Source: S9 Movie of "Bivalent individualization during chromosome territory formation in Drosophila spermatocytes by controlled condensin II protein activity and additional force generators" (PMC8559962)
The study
In Drosophila melanogaster males, chromosome pairs come to occupy separate regions (territories) of the spermatocyte nucleus before the first meiotic division. The authors use live imaging of fluorescent chromosome markers, mutants and inhibitors to ask what takes part in this, including the condensin II proteins Cap-H2 and Cap-D3.

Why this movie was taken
It follows pericentromeric satellite DNA in an early spermatocyte of genotype Cap-H2cc3/Df (a presumed null allele over a deficiency removing Cap-H2). Two fluorescent DNA-binding TALE proteins are expressed with bam-GAL4. Green2/3 (EGFP, green) binds the 1.686 satellite blocks of chromosomes 2 and 3. RedX (mCherry, apparently shown in magenta) binds the 359-bp satellite of the X chromosome. Both also give a weak diffuse signal throughout the nucleus. Single panel, maximum intensity projection of a z stack (29 planes, 0.8 µm apart, according to the methods). One frame per minute; printed clock (h:min:s) from 0:00:00 to 5:59:00. Scale bar 2 µm.

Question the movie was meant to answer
How do the labelled satellite regions behave over time in a spermatocyte nucleus of this genotype?

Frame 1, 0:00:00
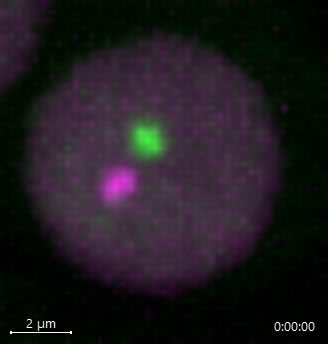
This is the nucleus of an early primary spermatocyte, about 8 µm across, preparing for meiosis I. Drosophila males pair homologs without crossovers or a synaptonemal complex. In the normal programme, as the nucleus grows through its long prophase, bivalents 2, 3 and X–Y lose associations with one another and settle into separate territories near the nuclear envelope. Condensin II, which includes Cap-H2, compacts chromosomes along their length and is thought to help pull such associations apart. Here Cap-H2 is presumably absent, so the movie asks whether the pericentromeric blocks can still separate and move apart.

The reporters follow only these blocks, not whole chromosomes. A diploid male nucleus has four large 1.686 targets, one on each homolog of 2 and 3, and a single X target. Green2/3 marks one dominant compact focus, so the autosomal blocks are probably clustered, with homologs together and chromosomes 2 and 3 still associated, although blocks stacked in depth could also merge in this projection. A very faint Green2/3 patch on the far side of the X may be a minor site or background. RedX marks one compact X block, its centre about 1.8 µm from the autosomal cluster but distinct from it. The nucleus therefore looks to be at an early stage, before autosomal separation is evident.

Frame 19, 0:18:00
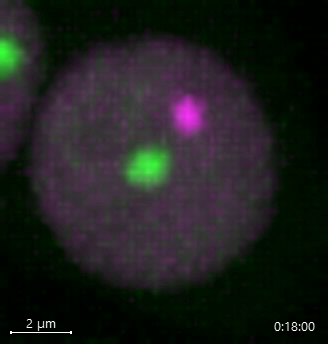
The pericentromeric regions are mobile while the autosomal blocks stay together. The X block drifts around one side of the autosomal cluster for about nine minutes, overlaps it at 12 minutes, and lies on the opposite side by 15 minutes. It ends about 2.2 µm away, so the swing is not lasting separation. The relative displacement of roughly 4 µm in six minutes looks faster than slow drift of large heterochromatin blocks. Probably the whole nucleus rolled, or cytoskeletal force passed through the nuclear envelope moved the chromosomes; with only two landmarks these cannot be told apart. The overlap may only be one block passing above the other in depth, so it does not show that X and autosomes joined.

The Green2/3 focus elongates and rounds up again without splitting, consistent with the autosomal blocks remaining associated. Mobility therefore persists without Cap-H2, but has not visibly dispersed the cluster. The faint Green2/3 patch noted earlier is no longer evident, which weakens the case for a minor site.

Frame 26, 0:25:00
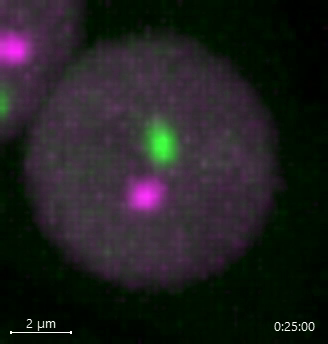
The X and autosomal pericentromeric blocks swing around each other again without lasting separation. The X block closes in from about 2.2 µm to 1.1 µm by 23 minutes, when its edge meets the autosomal cluster, then lies on the opposite side of the cluster, about 1.8 µm away, at 25 minutes. The last jump may span two minutes rather than one, since the 23- and 24-minute images look identical.

Both blocks move, roughly about a shared midpoint near the middle of the nucleus, turning nearly half a circle in one direction. This favours rolling of the nucleus, or of its chromatin as a whole, over independent drift of the X, and tilting in depth could explain the temporary closeness. The neighbouring nucleus's blocks also change position, so such movement is probably not unique to this cell. Without Cap-H2, the Green2/3 cluster remains single; its narrower final outline may just be an elongated cluster seen from another side.

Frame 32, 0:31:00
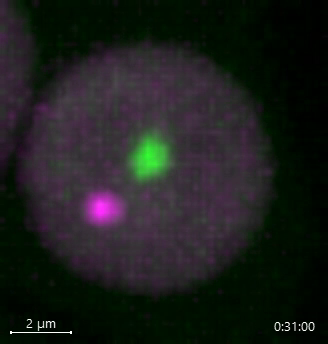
The large swings give way to a calmer phase, with the X and autosomal pericentromeric blocks keeping a nearly constant arrangement. The X block turns about 20° around the autosomal cluster in the first minute, then changes direction little. Its distance stays near 1.9 µm until 28 minutes and reaches about 2.3 µm by 31 minutes. Since the blocks were already about 2.2 µm apart at 18 minutes, this gain could come from slight tilting of the chromatin as a whole and does not yet show the X moving into its own territory. The movement is therefore episodic, as expected if force is applied intermittently, though its source remains unknown. The 29- and 30-minute images look identical, so stillness there is not evidence of a pause.

Without Cap-H2, the Green2/3 cluster still does not split. It broadens and looks slightly angular at 31 minutes, which could reflect a turned cluster or small shifts among its blocks; one frame cannot decide.

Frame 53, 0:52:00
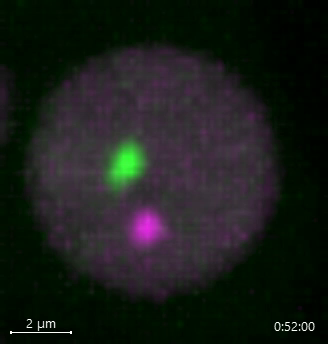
The X and autosomal pericentromeric blocks keep shifting without moving into separate regions. The gain to 2.3 µm does not last: the X block is about 1.6 µm from the autosomal cluster at 34 minutes and almost meets its edge at 37–38 minutes (about 1.5 µm). It springs back to 2.3 µm at 39 minutes, then lies 2.0–2.4 µm away. The X block's bearing from the cluster swings back and forth, including an abrupt turn of nearly 50° between 40 and 41 minutes that soon reverses, and turns about 30° again by 52 minutes. Quick, reversing jerks fit rocking of the chromatin as a whole under intermittent force, though separate movements of the two blocks are not excluded.

Without Cap-H2, Green2/3 still marks one connected cluster. It is elongated at 42 minutes, rounder at 45, and drawn out to one side at 48 and 52. Such reversible change suggests several linked blocks seen from different sides or shifting slightly against each other. The dimmer extension could be one block beginning to shift outward, but no gap has opened, so autosomal separation is not yet shown.

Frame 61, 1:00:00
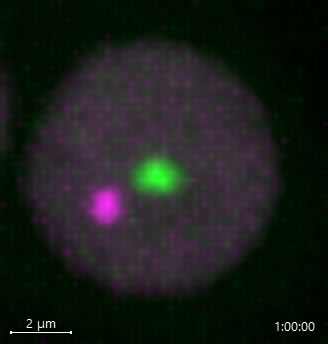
The calmer phase ends, and the X and autosomal pericentromeric blocks make a third large swing past each other. The X block moves from about 2.2 µm to 1.0 µm from the autosomal cluster by 56 minutes, turning around it as it closes in. By 58 minutes it already overlaps the cluster's opposite side, and at 60 minutes it stands clear, about 1.9 µm away. The 56- and 57-minute images look identical, so the crossing took no more than about two minutes.

During the crossing the two blocks move in opposite directions near the middle of the nucleus, as expected if they lie at different depths in chromatin that is rolling. Independent movement remains possible, and the brief overlap need not mean contact.

Without Cap-H2, Green2/3 still marks one cluster. Its extension shrinks into a compact outline by 56 minutes, weakening the idea that one block was shifting outward; the cluster then broadens again without a gap, so lasting autosomal separation remains undetected after an hour.

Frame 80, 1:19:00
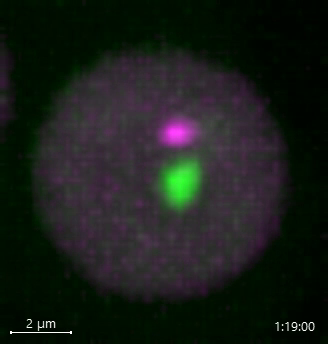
The X block now sweeps around the autosomal cluster while keeping its distance, as expected if the nucleus or its chromatin rotates mostly in the image plane about an axis near the cluster. The X moves little around the cluster until 63 minutes. It then sweeps about 150° by 73 minutes, some 80° of it in the single minute after 68, while their spacing stays at 2.0–2.4 µm. In that minute the X travels about 2 µm and the cluster only about 0.4 µm. A pivot close to the cluster could explain this, but the X moving partly on its own is not excluded. Unlike the earlier crossings, the blocks do not overlap, so the turning axis probably varies. After a lull the motion reverses by roughly 40° by 79 minutes, and the spacing shortens to about 1.6 µm, possibly through tilting.

Without Cap-H2, Green2/3 still marks one cluster. From 70 minutes its long axis tips with the X block and steepens again during the reversal, so much of its changing outline is probably orientation rather than blocks shifting within it. No gap opens, and the X is no farther away than at the start: the movement has been vigorous but has not sorted these regions apart.

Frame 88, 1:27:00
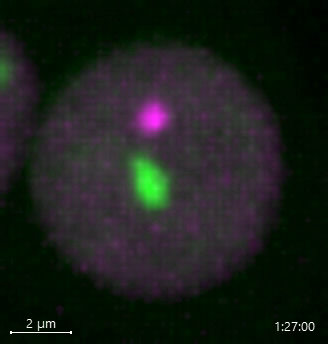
The X and autosomal pericentromeric blocks draw together and then spring apart, without passing each other this time. Their spacing first widens to about 2.0 µm. It then shortens from 22 minutes past the hour to about 1.1 µm by 24 minutes, and the edges still overlap at 26. One minute later the X is about 2.1 µm away, on the same side as before. Within the nucleus it is mainly the autosomal cluster that moves: it shifts toward the X and then about 1 µm back, while the X moves only about 0.3 µm in that last minute. The X is therefore not breaking free. Chromatin rolling in depth about an axis near the X could do this, as could the cluster moving partly on its own. The neighbouring nucleus also shifts closer in that minute, so cells jostling each other may contribute.

The autosomal cluster's long axis tips by about 40° over the interval while the X's bearing barely changes. Rolling about the line joining them could do this, but shifts within the cluster remain possible. Without Cap-H2, Green2/3 still marks one unsplit cluster.

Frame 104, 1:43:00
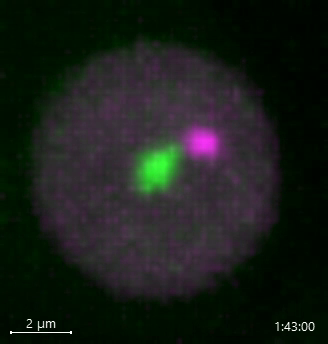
The X and autosomal pericentromeric blocks turn together again, in steps, as expected if the chromatin or whole nucleus rotates rather than the X travelling alone. From 1:30 to 1:43 the X block moves about 75° around the Green2/3 cluster. It makes two quick steps of roughly 35°, each within about a minute (1:31–1:32 and 1:39–1:40), with a slight reversal between them. The cluster's long axis turns the same way by about 50–60°, its tapered end staying roughly toward the X, while the cluster remains near the middle of the nucleus. The turning axis therefore probably passes close to it.

Spacing peaks near 2.5 µm at 1:33 and falls to about 1.7 µm, leaving the cluster's narrow tip almost at the X block. A physical link between them is possible, but tilting in depth would look the same. The neighbouring nucleus has left the field by 1:32 while turning continues, so contact with that cell is probably not the main driver. Without Cap-H2, the autosomal cluster still shows no split, and the X has gained no lasting distance.

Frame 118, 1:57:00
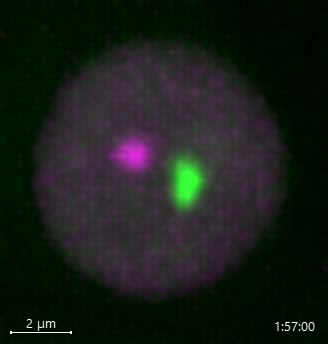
The X and autosomal pericentromeric blocks make a fourth swing past each other, probably because the chromatin or whole nucleus first turns and then rolls in depth. The X block moves about 45° around the Green2/3 cluster by 1:45, then roughly 20° back by 1:48, with spacing falling to 1.4–1.6 µm. By 1:50 it overlaps one end of the cluster. It has reached the other side by 1:52, stays overlapped at 1:55, then stands about 2.0 µm away at 1:57. The X and the cluster shift in opposite directions through the nucleus, as rolling predicts for blocks at different depths, but independent movement is not excluded.

The cluster's narrow tip no longer points at the X, and a gap separates them, so the tip offers less support for a physical link; unlabelled DNA could still connect them. Without Cap-H2, Green2/3 remains one unsplit, elongated cluster after nearly two hours, and the final spacing lies within the earlier range.

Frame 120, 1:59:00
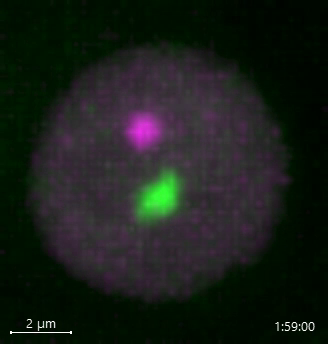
The X and autosomal pericentromeric blocks turn together again, straight after the last crossing, as expected if the chromatin or the whole nucleus is now rotating mostly in the image plane. The X block sweeps about 45° around the Green2/3 cluster, roughly 30° of it in the first minute. The cluster's long axis turns the same way by about 35–40°. Both blocks circle a point near the middle of the nucleus, moving to different sides of it, so an X travelling alone would not explain the pattern.

Spacing widens from about 2.0 to 2.4 µm at 1:58, then is about 2.3 µm. That lies within the range already seen, and tilting that brings both blocks to similar depth could account for it, so it is not evidence of the X moving into its own territory. Without Cap-H2, the autosomal cluster becomes more angular, with two tapered ends, but no gap opens. The taper could be one block protruding slightly or a new viewing angle.

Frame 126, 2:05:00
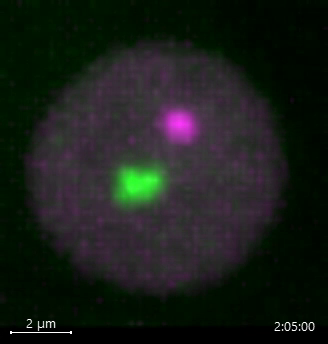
The X and autosomal pericentromeric blocks stay nearly still for several minutes, then turn together abruptly, so the rotation remains episodic, as if force on the nucleus or its chromatin were intermittent. The X block's bearing around the Green2/3 cluster drifts by only 10–15° and back until 2:04, although the 1:59/2:00 and 2:02/2:03 images look identical and hide some timing. It then sweeps about 40° in a single minute.

The cluster turns the same way, carrying a shallow notch that keeps facing roughly toward the X. That favours turning as a unit, but the X travels about 1.4 µm and the cluster only about 0.4 µm, so the pivot lies nearer the cluster, or the X moved partly on its own.

The notch suggests at least two linked blocks, with no gap between them despite the absence of Cap-H2. Spacing stays near 2.3–2.4 µm, as in-plane rotation predicts, and does not yet indicate progressive separation of the X.

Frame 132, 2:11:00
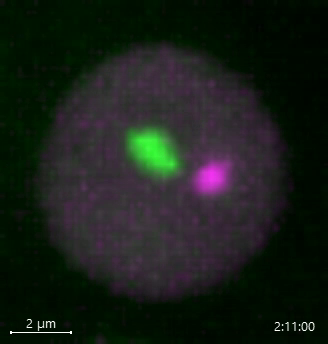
The nucleus, or all its chromatin together, makes another abrupt turn, and this one fits rotation as a unit better than any earlier episode. The X block's bearing around the Green2/3 cluster shifts by about 25° by 2:08 and hardly changes to 2:10. By 2:11 it has swept another 55° or so, the cluster's long axis has tipped the same way by about 70°, and both blocks have circled the nuclear centre by similar angles. The X lies farther from that centre and so travels farther, which could also explain its larger displacement at 2:05. The 2:09 and 2:10 images look identical, so the turn may have taken up to two minutes.

Spacing reaches about 2.6 µm at 2:07, slightly beyond the earlier range, but returns to about 2.1 µm, so the X shows no lasting separation. Without Cap-H2, the autosomal cluster loses its notch and smooths into an elongated outline. Its blocks have either shifted slightly or turned in depth; no gap opens.

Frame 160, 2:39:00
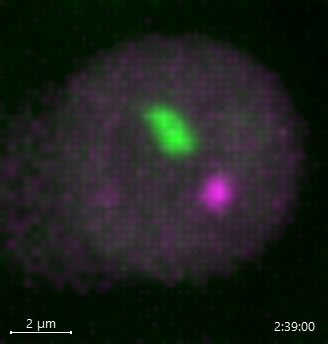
The chromatin rocks one way and back, but the autosomal cluster turns more than the X block's bearing does, so a simple in-plane turn of one rigid unit fits less well than at 2:11. The X block's bearing around the Green2/3 cluster changes by about 60° by 2:30, over half of it between 2:16 and 2:20, then returns by about 30°. The cluster's long axis swings the same way by roughly 100° and comes back by about 80°, half of that after 2:34, while the X's bearing barely changes. Rotation out of the image plane could explain the mismatch, as could the cluster twisting or its blocks shifting partly on their own.

Spacing reaches about 2.7 µm at 2:22, dips to about 1.7 µm at 2:27–2:28, then rebounds to 2.4 µm within a minute. It peaks near 2.9 µm at 2:32, beyond the earlier maximum, and has eased to about 2.5 µm by 2:39. This may be the X beginning to move away, but such quick swings fit changing tilt at least as well; a sustained rise is needed to decide. Without Cap-H2, the Green2/3 cluster tapers and reshapes reversibly but does not split.

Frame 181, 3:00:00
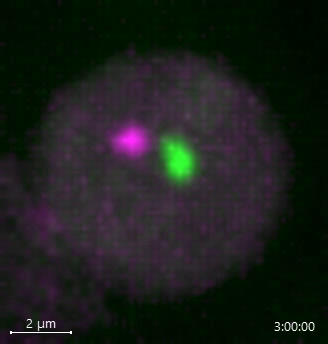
The nucleus, or its chromatin as a whole, probably rolls in depth again, ending the widely spaced phase without separating the X from the autosomes. X–cluster spacing stays near 2.5 µm to 2:42. The X block then sweeps about 150° around the Green2/3 cluster by 2:50, most of it in the one minute after 2:47, when it crosses about 2 µm of the nucleus. It meets the cluster's edge at about 1.0 µm and lies almost over the cluster at 2:51–2:52. It springs clear at 2:53, swings out to about 2.4 µm at 2:58, and is about 1.7 µm away at 3:00. The suggestion at 2:39 that the X might be starting to move away is therefore weakened.

Without Cap-H2, Green2/3 stretches into a tapered strand about 2.3 µm long from 2:40 to 2:47, then shortens abruptly as the X swings past and stays compact. This timing suggests autosomal blocks joined in a row and then viewed nearer end-on as the chromatin rolls. The blocks drawing apart and recoiling remains possible, but no gap opens.

A second RedX focus, bright at 2:42 but fainter before and after, probably belongs to the adjoining nucleus overlapping in projection, not to a split X block.

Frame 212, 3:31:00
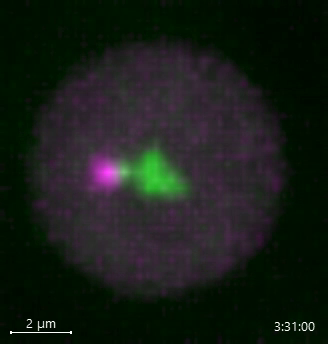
The X and autosomal pericentromeric blocks draw together, stay overlapped for about twenty minutes and come apart again, and the autosomal cluster emerges looser, with a small part nearly detached. X–cluster spacing falls from about 1.7 to 1.1 µm by 3:06, and the two then touch or overlap in nearly every image to 3:26. From 3:18 to 3:22 the X lies toward a different side of the cluster, then returns to its original one. It is 1.8–1.9 µm away at 3:27–3:29 and about 1.4 µm at 3:31. Rolling in depth could again explain the overlap, so contact is not proven, and the X has gained no distance.

Green2/3 is compact and round at 3:10, but by 3:13 it sends out a dim tail pointing away from the X, which shortens at 3:18 and shows again afterwards. By 3:25 the cluster is triangular, with a second arm reaching the X block, and it dims at 3:30. At 3:31 a small focus lies beside the X, about 1.1 µm from the main cluster, joined to it only by a faint neck. This is the strongest sign yet, without Cap-H2, of autosomal satellite DNA being drawn out, perhaps by a physical link to the X, although the first tail pointed the other way. A side-on view of already linked blocks could also spread the signal, and a minor site beside the X remains possible. Lasting separation is not yet shown.

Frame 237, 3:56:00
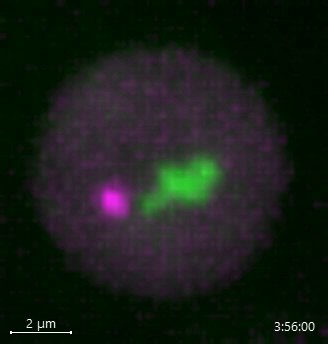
The autosomal cluster stays loosened, so its blocks now look like several linked parts rather than one compact mass. The small Green2/3 focus beside the X is part of a broad lobe of the cluster by 3:33, so it had not separated. The cluster then stretches to about 3 µm by 3:44, beyond its earlier 2.3 µm, and at 3:48 shows a bright lobe with two dimmer arms. It closes into a broad oval at 3:52, thins at the base of its arm at 3:54 and is drawn out again at 3:56, about 3 µm long. Repeated stretching and closing suggests blocks held by connections that give but do not part, possibly softer without Cap-H2, though changing view contributes.

The X springs from about 1.4 to 2.5 µm away within two minutes, by 3:33, then stays within earlier distances. The arm usually points toward it but meets it only briefly, at 3:32 and around 3:44, so a firm tether looks less likely. From 3:52 to 3:56 the X and the cluster turn the same way by roughly 35°, so chromatin rotation continues. Lasting separation remains undetected.

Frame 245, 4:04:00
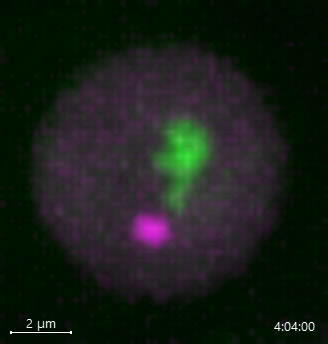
The nucleus, or all its chromatin together, turns again, mostly in the image plane and in steps. Between 3:56 and 4:04 the X block's bearing around the autosomal cluster shifts by about 50°. It turns some 40° from 3:57 to 4:01, swings back almost 20° at 4:02, then goes forward again by about 35° in two minutes. The cluster's long axis tips forward, back and forward with it, and by a similar total, which independent drift of the X would not explain.

The dim Green2/3 arm persists throughout, its tip staying near the X across an unlabelled gap. Since an in-plane turn hardly alters the view, the arm is probably a real part of the cluster, perhaps one autosomal block joined by a thinner neck. Rotation as a unit would keep it facing the X without a tether. Without Cap-H2, the arm has neither retracted nor broken away. X–cluster spacing, about 2.2–2.7 µm, remains within its earlier range, so lasting separation is still not shown.

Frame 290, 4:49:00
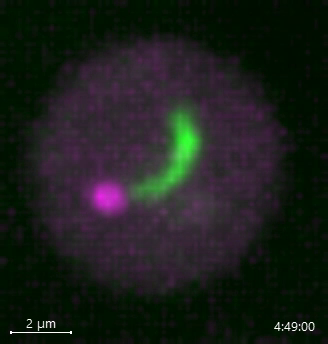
The autosomal satellite blocks are being drawn out into a strand rather than separating, which strengthens the idea of linked blocks that yield without parting. The X block first swings back about 50° around the Green2/3 cluster by 4:19, undoing the previous turn. Meanwhile the broad body and its dim arm become one slender, even strand, by 4:13. After 4:19 the X's bearing only wavers by about 15° either way while the cluster goes on changing shape, so in-plane rotation cannot be the cause. A small end focus pinches off from the larger body at 4:25–4:26 and again around 4:30–4:33, the strand bends sharply by 4:34, and it becomes a smooth arc by 4:49. Its path of nearly 4 µm is the longest yet. Rolling in depth may expose more of its curve, but projection cannot lengthen it, so the blocks really extend this far. Even at its thinnest the neck stays clearly above the nuclear background, so the blocks remain connected.

From 4:26 the arm's tip lies almost against the X for about twenty minutes, after a clear gap at 4:19. A link to the X is thus more plausible than at 3:56, though still unproven. Pulling between chromosomes on chromatin softened by loss of Cap-H2 is one possible cause. Lasting separation remains undetected: X–cluster spacing is about 2.6 µm, and the X is no farther from the nuclear centre.

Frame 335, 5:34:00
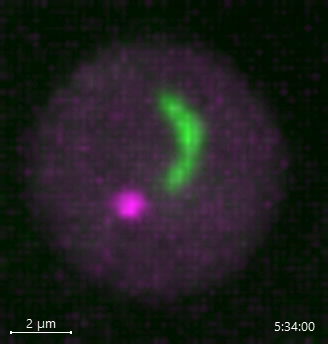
The autosomal satellite blocks settle into a persistent curved strand, still joined end to end, while the large swings of the chromatin die down. The X block's bearing around the Green2/3 cluster shifts by only about 20° in 45 minutes, so continual rolling no longer explains the cluster's elongated appearance. The strand shortens to about 3 µm by 4:56, when two brighter lobes flank a dimmer stretch, then evens out and again spans nearly 4 µm around 5:10. It shortens once more to about 3 µm at 5:26 and lengthens again by 5:33. It is probably the autosomal blocks lined up in a row, flexing at compliant joins; loss of Cap-H2 could contribute to their softness, but this movie has no control.

The tip pulls clear of the X by 4:56, comes close at 5:08–5:19, and ends about 0.7 µm away. The near-contact at 4:49 was therefore transient, which weakens the case for a short, firm tether, though stretchable unlabelled chromatin could still link them. X–cluster spacing stays near 2.3–2.8 µm, and the X lies closer to the nuclear centre in projection, so territory separation remains undetected.

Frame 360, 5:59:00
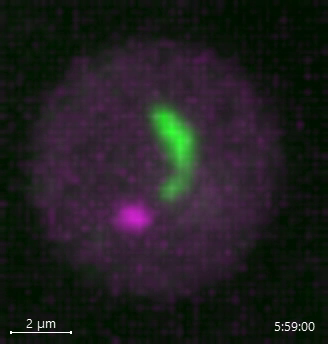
The autosomal satellite blocks stay joined as a curved strand to the end of the recording, bending and thinning mainly near the end closest to the X. At 5:42 that end forms a small, dimmer Green2/3 focus on a narrow neck, but by 5:46 it is again part of a smooth arc. It hooks sharply at 5:55, and the neck is dim again at 5:59. A pinch near this end was also seen at 4:26, so it probably marks a flexible join between blocks rather than a break in progress.

The X block's bearing around the strand changes by only about 10°, so large rotation remains absent. X–cluster spacing stays near 2.6 µm, and the tip never clearly touches the X.

After six hours without Cap-H2, the autosomal blocks have been strongly moved and drawn out but not resolved. This suggests forces still act on the chromatin while its connections persist. It fits a role for condensin II in separating bivalents, but one cell without a control cannot establish that, nor exclude later separation.

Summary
In early spermatocytes, chromosome pairs normally give up associations with other pairs and occupy separate territories, which requires condensin II (PMC2562520). Here Cap-H2 is presumably absent, and the reporters follow only pericentromeric satellite blocks. At 0:00 the Green2/3 blocks of chromosomes 2 and 3 form one compact cluster, probably the shared chromocenter, about 1.7 µm from the single X block. For about four hours the two landmarks turn or swing past each other in bursts (for example 0:15, 0:25, 0:58, 1:09, 1:57, 2:11 and 2:48). They often turn together, so the nucleus or its whole chromatin probably rotates, driven by forces not seen here.

From about 3:13, while the X overlaps it, the autosomal cluster begins to loosen. It stretches and closes again between 3:33 and 3:56, pinches at 4:26, and forms an arc nearly 4 µm long by 4:49. Large rotations have died down by then. The arc bends, shortens and lengthens until 5:59 but never splits, probably because its blocks remain linked by flexible connections.

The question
The movie answers partly. In this nucleus the satellite regions stay mobile, yet the autosomal blocks do not resolve into separate foci: one compact cluster (0:00, 1:00, 1:59) loosens at 3:31 and becomes a connected strand by 4:49–5:59. Even at its thinnest, the neck stays well above background. The X block remains single and distinct, apart from passing overlaps. Its distance from the cluster ends near 2.7 µm, but such distances were seen at 2:32, and the cluster's elongation and varying views contribute, so it does not show a new X territory.

In the study's control movie (S8) the Green2/3 focus becomes two-lobed and then splits within 20 minutes into two foci that stay about 3 µm apart. In a nucleus with another Cap-H2 allele (S10) it forms two lobes late in six hours, which part by up to about 2 µm but come close again in between. Failure of lasting separation here fits the published view that chromocenter disruption fails without condensin II while residual forces still stretch it (PMC9359577). Single cells of unmatched stage cannot prove that loss of Cap-H2 causes the difference. Territory formation takes a few hours within a four-day growth period (PMC9359577), so later separation is not excluded. Projection also hides depth, and Green2/3 does not distinguish chromosome 2 from 3.

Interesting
1. Chromatin rotates in bursts, then quietens. The X's bearing jumps by more than 25° in a minute about 20 times in the first three hours, once in the fourth and never in the last two. The control and the other mutant nucleus swing at least as vigorously, so rotation itself is not a result of losing Cap-H2. Cytoskeletal force transmitted through the nuclear envelope could drive it, and the quietening could be developmental or reflect imaging stress. Rotation is fairly certain; its cause is not. Test with 3D tracking alongside an envelope landmark, microtubule, actin or LINC-complex disruption, and lower light exposure.

2. The autosomal strand repeatedly pinches near its X-facing end (4:26, 5:42, 5:59) without breaking. This could be a join between chromosomes 2 and 3, between homologs, or within one stretched block. I am confident of the thinning, not of its identity. The control cluster also passes through a necked form, so this may be a normal intermediate that stalls. Test with chromosome-specific probes and by cutting the neck with a laser.

3. The X block stays compact while the autosomal satellite stretches, which argues against general satellite decompaction. Pulling on linked autosomal blocks is possible, but the single, unpaired X target makes the comparison unequal. Confidence is moderate. Test by measuring block volumes in 3D in mutant and control cells.

